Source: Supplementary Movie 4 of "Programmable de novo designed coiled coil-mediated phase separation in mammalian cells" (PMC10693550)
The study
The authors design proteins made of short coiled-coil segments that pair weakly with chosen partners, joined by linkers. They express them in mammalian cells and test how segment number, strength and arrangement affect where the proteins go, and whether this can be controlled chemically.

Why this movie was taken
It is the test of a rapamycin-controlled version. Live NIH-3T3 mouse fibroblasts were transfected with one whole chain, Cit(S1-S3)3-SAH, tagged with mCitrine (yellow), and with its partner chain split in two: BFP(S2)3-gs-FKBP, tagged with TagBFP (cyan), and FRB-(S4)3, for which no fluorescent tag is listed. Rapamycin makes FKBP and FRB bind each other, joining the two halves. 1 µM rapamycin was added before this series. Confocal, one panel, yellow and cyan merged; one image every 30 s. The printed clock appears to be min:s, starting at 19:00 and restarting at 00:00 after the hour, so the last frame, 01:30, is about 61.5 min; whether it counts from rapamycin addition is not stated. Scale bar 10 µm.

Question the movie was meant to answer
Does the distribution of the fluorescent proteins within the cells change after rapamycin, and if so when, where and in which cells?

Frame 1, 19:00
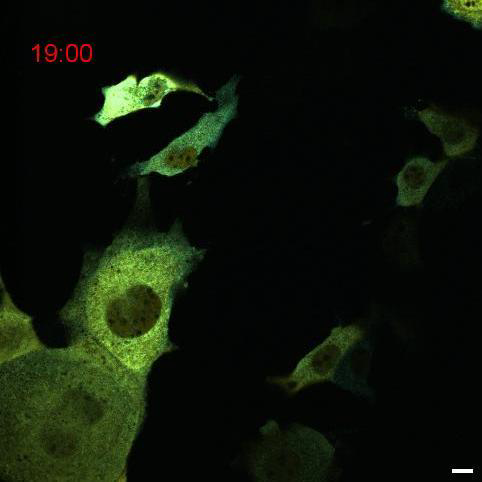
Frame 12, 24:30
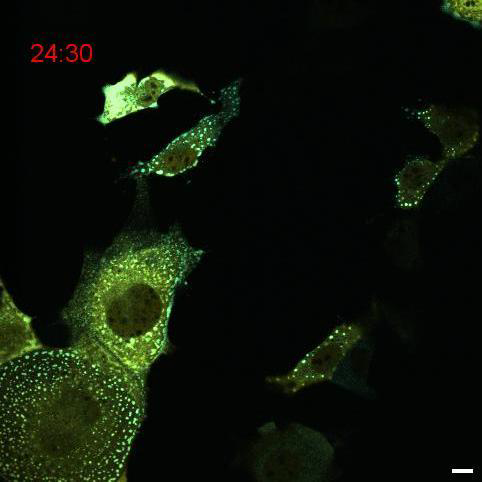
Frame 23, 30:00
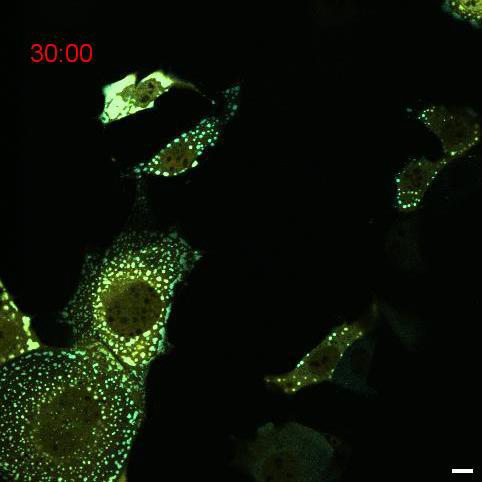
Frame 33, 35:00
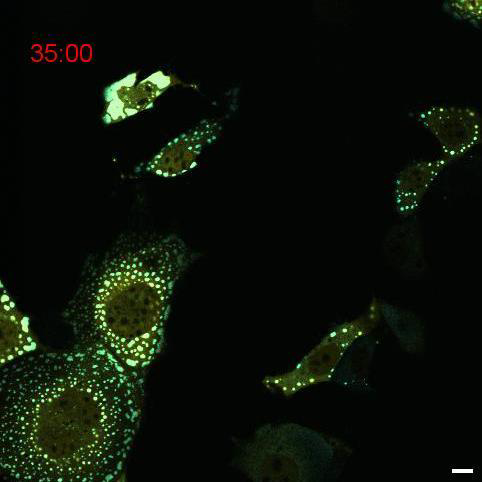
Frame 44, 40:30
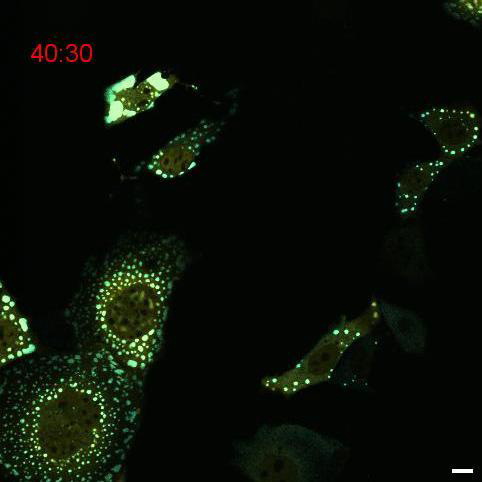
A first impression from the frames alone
Condensation advances from cell edge toward nucleus over minutes. Seen: the flat cell's margin becomes grainy about 20:00, puncta fill the outer cytoplasm by 21:00-22:30, and the perinuclear region follows about 3 min later. Established: a small molecule diffuses across a cell within seconds if nothing binds it. Inference: a lag of minutes needs something more, such as abundant FKBP capturing rapamycin as it enters (a reaction-diffusion front), slow transport of the protein chains, or easier nucleation in thin, organelle-poor cytoplasm. If capture is the cause, the front reports the ratio of FKBP to incoming rapamycin.

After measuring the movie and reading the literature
Droplets appear rim-first in one flat cell
After rapamycin, droplets in one large flat fibroblast appeared about two minutes earlier in the outer cytoplasm than near the nucleus, but this held clearly in only one of three cells that could be timed, so it is not good evidence for a drug front sweeping inward.

Rapamycin here joins two half-chains so that they can condense with a whole partner. The first reader saw droplets start at the cell edge and advance toward the nucleus, and proposed a front of captured drug. No available movie can test that cause: neither drug nor FRB is visible, there is one optical plane, and the only other induction movie was already condensing.

The order itself is clear in one of three cells that could be timed by region. In the large flat cell, droplets reach half density at about frame 4 in the outer cytoplasm, frame 8 beside the nucleus and frame 12-14 over it. The outer-to-perinuclear lag is 1.4-2.7 min with 95% confidence and outer precedes juxtanuclear in six of six sectors. Lateral drift and saturation do not explain it, and droplets hardly move inward. Timing follows distance from the nucleus, not from the edge: the edge correlation drops to 0.13 once nuclear distance is removed. The over-nucleus step is less secure because focus appears to shift from about frame 17, and in two sectors it is not later than the ring around it.

The neighbouring fibroblast shows no inward order in its extranuclear cytoplasm, and its left lamella is last. In the elongated cell the thin process condenses after the body. The touching pair looks rim-first, as the paper's Fig. 6c shows without comment, but has too few interior droplets to time.

The late thin regions count against easy nucleation in thin cytoplasm and against timing set by access to membrane. The FKBP chain is mobile: in the flat cell blue signal rises 40-53% in the outer rings and falls 47% over the nucleus. I first read this as outer droplets draining the centre. A further test weakened that: nuclear blue also falls 36% and 43% in the neighbour and elongated cell, which lack the order. Competition for partner chains therefore remains a guess alongside slow dimer build-up, local composition and focal-plane effects.

Single halves stay diffuse with rapamycin (Supplementary Fig. 14), so condensation needs both halves. The passages I read report the 20-minute onset, not spatial order. Binding-slowed inward fronts are known for a nuclear dye (PMC6319770). I found no printed edge-first induced condensation, but one clear cell with exceptions beside it is modest. Well-mixed drug, z-stacks and a direct FKBP-FRB reporter would decide.

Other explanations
1. Rapamycin capture giving an inward front, about 15%. For: 6 of 6 sectors of the flat cell; contact margin later than free margins (7 vs 4-5), though cells overlap there. Against: drug can enter over the whole upper surface; the FKBP chain redistributes within minutes, so the trap is mobile; the thin process of the elongated cell is last; timing tracks nuclear, not edge, distance; per-cell onset shows no simple dependence on brightness. Not excluded.
2. Thickness-limited filling or easier nucleation in thin, organelle-poor cytoplasm, about 20%. For: late zone near/over the nucleus in the flat cell; upper-right lamella of the neighbour (9) precedes perinuclear (11). Against: its left lamella (13) and the elongated cell's process (11) are late.
3. Focal-plane/geometry effect, about 25%. For: nuclear outline appears and margins fade, blue/red ratio varies with position. Against: no brightness step before frame 17 and extranuclear rings show the lag. Likely contributes over the nucleus.
4. Inward droplet transport: rejected. 5. Noise, lateral drift, saturation: rejected for the flat cell.

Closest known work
PMC10693550 (source, opened): same movie; Fig. 6c shows the pair rim-first without analysis. PMC6319770 (opened), nearest in mechanism: DNA-binding dye enters nuclei periphery-first, two to three orders slower than free diffusion, explained by binding. Same trapping idea; differs in immobile DNA sites, nucleus, no condensation. PMC10541124 synDrops (opened): ligand-induced synthetic condensates, nucleation and growth kinetics; no edge-to-centre order in passages read. PMC11623935 (opened): some small drugs diffuse slowly in cytoplasm (0.4-4 um2/s), weakening the premise that small molecules always cross in seconds; not rapamycin. PMC10104779 (not opened; abstract): condensate sizes. What is left as new: only the timed outer-first order in one cell of an induced synthetic condensate, mechanism unknown.

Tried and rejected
Granularity threshold maps were contaminated by texture in the neighbour; replaced by persistent puncta counts. Movie 5 analysis failed (false peaks in frame 1), not used. Droplet drift as cause rejected. Central BFP loss as a specific signature of outer-first order rejected: it recurs in the neighbour and elongated cell. Per-cell onset (excess variance >0.01) vs median green: flat 63, frame 6; elongated 64, 6; lone 39, 6; lower pair 44, 9; bright top cell 221, 6; neighbour 107, 9; corner 75, 15; dim cell 22, never; the bright cell is near saturation, so weak evidence. Ten-search limit not used up.

